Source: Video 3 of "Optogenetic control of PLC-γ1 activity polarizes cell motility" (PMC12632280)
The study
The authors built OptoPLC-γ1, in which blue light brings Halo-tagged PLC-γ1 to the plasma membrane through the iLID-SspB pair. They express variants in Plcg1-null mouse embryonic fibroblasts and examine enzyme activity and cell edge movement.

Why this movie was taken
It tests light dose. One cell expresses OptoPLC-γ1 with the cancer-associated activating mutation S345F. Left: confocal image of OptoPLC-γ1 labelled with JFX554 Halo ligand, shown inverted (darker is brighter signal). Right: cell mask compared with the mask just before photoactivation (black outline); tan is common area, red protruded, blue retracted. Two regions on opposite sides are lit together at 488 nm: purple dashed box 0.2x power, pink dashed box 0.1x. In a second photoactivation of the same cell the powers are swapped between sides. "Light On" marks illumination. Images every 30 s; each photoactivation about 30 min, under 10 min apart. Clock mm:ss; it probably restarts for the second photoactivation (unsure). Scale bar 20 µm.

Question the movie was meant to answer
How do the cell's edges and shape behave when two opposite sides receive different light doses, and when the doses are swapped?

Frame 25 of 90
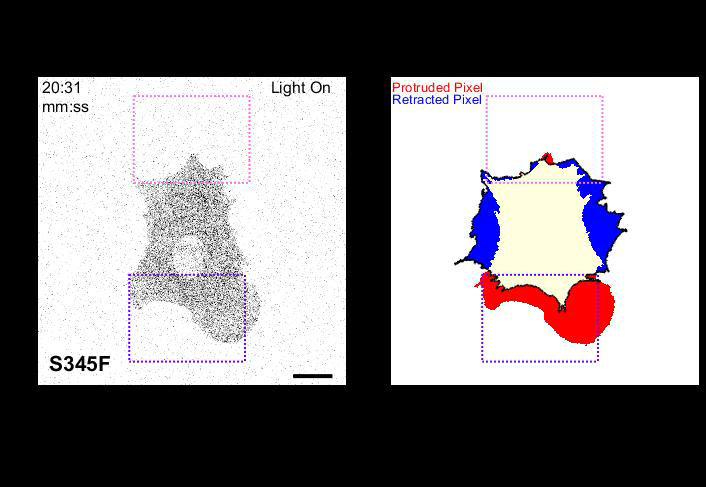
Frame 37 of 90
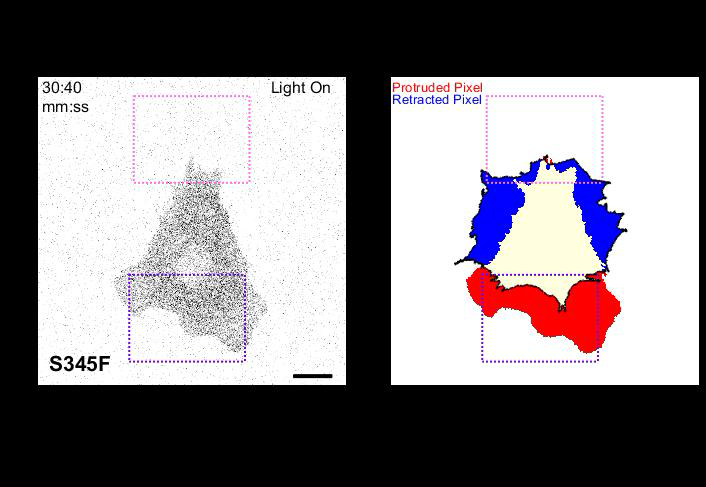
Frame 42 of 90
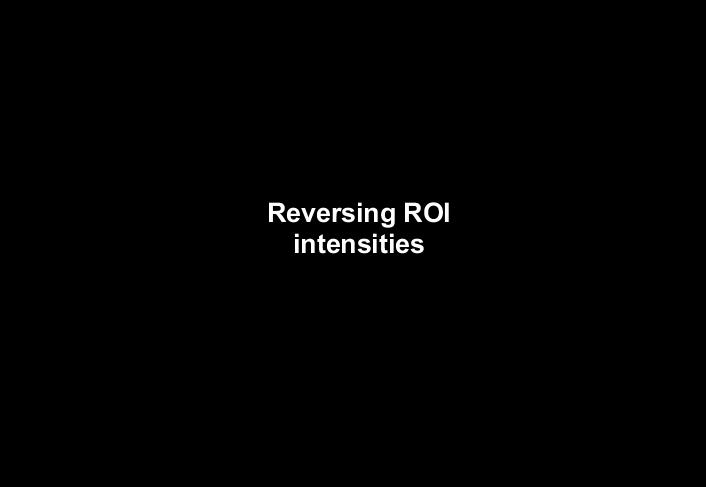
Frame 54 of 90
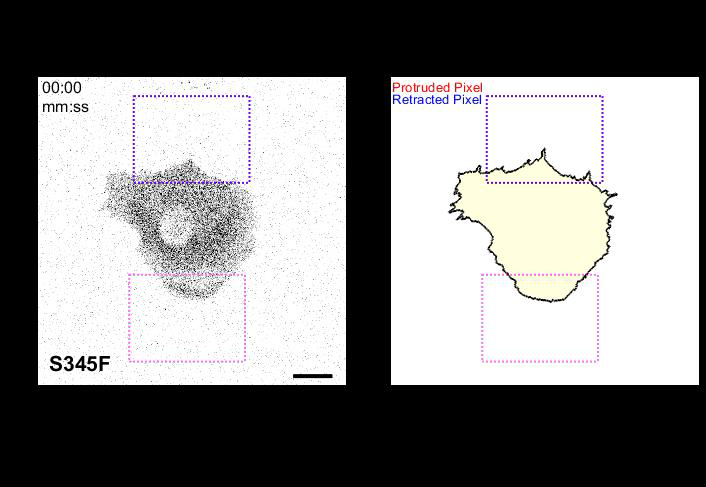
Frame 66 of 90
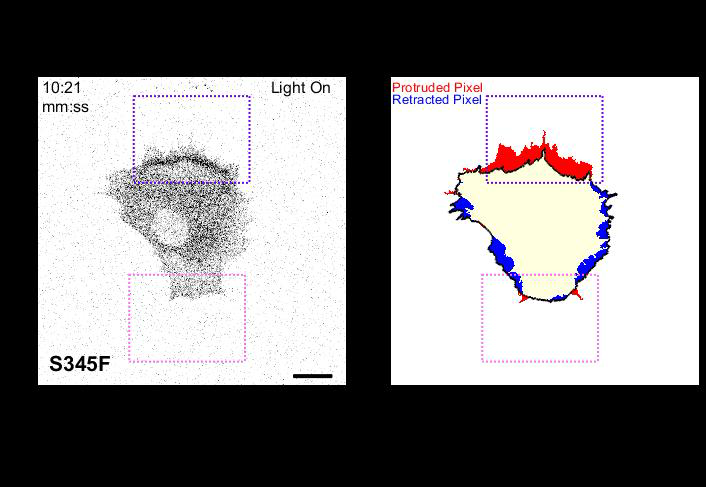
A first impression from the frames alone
The cell shortens and rounds in the dark; relative to the nucleus, the tail shortens more than the old front. Seen: the long wedge becomes a shorter, wider cell. In the fixed field the old front seems to lose about 25 µm, but the nucleus shifts about 20 µm the same way. By rough contact-sheet estimates relative to the nucleus, the front side shortens by only about 7 µm and the tail side by about 15 µm. This weakens my earlier reading of a 25 µm front collapse. Inference: either the field was re-centred and tail recoil dominated, or the nucleus moved back as the front collapsed. These imply different memories of polarity: lasting rear contraction versus loss of an unsupported front.

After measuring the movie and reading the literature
Apparent front collapse probably a moved camera view
In one cell, a front that seems to shrink back during an unseen 11-minute pause probably did not: marks on the glass suggest the view was moved by about 45 µm, and that the cell drew in its tail and moved on toward the side that had been lit more brightly.

The deciding tests are missing: there is no stage record and no image inside the gap. What follows concerns one cell and one interval.

During the first activation the cell becomes a wedge, with two lobes in the brighter (0.2x) box and a narrow tail in the dimmer one. The movie cuts to a card (frames 38-53) and returns about 11 min later by Figure 3D's clock to a compact cell. The reader's numbers hold: length falls from 92 to 67 µm, and relative to the nucleus the old front loses 8 µm and the tail 17 µm. Maximum width does not grow.

How the cell moved over the glass is inferred. The light boxes occupy the same display positions before and after, yet the authors repositioned them on the cell edges, so the view probably followed them. A low-signal patch where the right edge had withdrawn has a counterpart about 45 µm higher in activation 2. Masked correlation peaks there and is nil at zero; resampling frames gives -86.5±3.4 px. New specks near the former tail tip fit this shift. On it, the tail came forward about 42 µm, the nucleus and central front about 25 µm, and the sides hardly moved. The apparent front collapse would then be a re-centring effect, and the reader's first option is favoured, with continued forward travel added. I put this at 75%.

Several measurements do not help or go against it. Without the patch no shift wins. Other filter scales peak elsewhere. The left vacated strip shows no footprint, and strip brightness is nearly as high at another shift. Cell overlap improves only from 0.60 to 0.67. Fine grain is fixed detector or codec pattern. Faint residue inside the former tail outline cannot count, since its comparison strip contains the patch and a similar haze exists in activation 1. A different shift, including a still nucleus with both ends shortening, remains possible.

It did not repeat. In the one comparable gap, media-2, the formerly lit front withdrew about 7 µm and the rear stayed still. Rac1-induced lamellipodia also recede promptly when light stops, and abrupt tail release is ordinary for fibroblasts. Whether polarity set by PLC-γ1 outlasts light is therefore untested, and I hold it at 20%. The paper shows both end frames in Figure 3D but analyses each activation separately. The practical point is that front and tail positions must not be compared across this cut without registration.

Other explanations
1. Fixed field; front collapses about 28 µm and the nucleus moves back (the reader's second option): about 8%. The repositioned ROIs at unchanged display positions speak against it. It would need the patch match and the new specks to be coincidence.
2. The field moved by another amount, for example about 20 µm with the nucleus still and both ends shortening: about 17%. Not favoured by the sigma 2-3 maps, but not excluded, because the registration has one main landmark. Even here the tail shortens more than the front, as the reader said.
3. Mask or threshold artefact: unlikely as the main cause; the change is plain in the raw panel. The source segments by manual threshold.
4. Within the favoured geometry the cause is open: passive tail release, ordinary fibroblast persistence, incomplete decay of recruitment, or lasting polarity set by PLC-γ1. No control separates them.

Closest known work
Nearest opened: PMC12632280 (source), same cell and end frames, no analysis of the interval. 
PMC10881163 (opened, passages): fibroblasts make abrupt retractions of a narrow trailing edge, often apparently passive release of adhesions. Same: tail loss in a mesenchymal cell. Differs: general statement in a keratinocyte paper, no light cue.
PMC4029798 (opened, passages): after photoactivated Rac1 is switched off in PC-3 cells, lamellipodia promptly recede. This is the opposite of the inferred front advance here and resembles media-2.
PMC8963884 and PMC8595366: abstract openings only; leads on persistence and on resistant rears, not tests.
Left as new: only the probable re-registration and net forward shift of one OptoPLC-γ1 S345F cell between activations. Searches found no other PLC-γ1 case; they cover only openly licensed titles and abstracts.

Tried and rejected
Fine-grain background registration: correlates at zero within activations (0.28) and across the gap (0.22-0.25), so it is fixed detector or codec pattern, not a substrate mark. It neither supports nor refutes a field move.
Correlation without background filtering (s=4), or at s=1, peaked elsewhere, often on small overlaps.
Patch masked out: no clear winner.
Left footprint and mean strip brightness: not specific.
Tail residue as independent support: withdrawn, because the comparison strip includes the fitted patch and a similar haze exists in activation 1.
Neighbour cell in media-2 as fiducial: it moves, so the common field there was judged by eye.

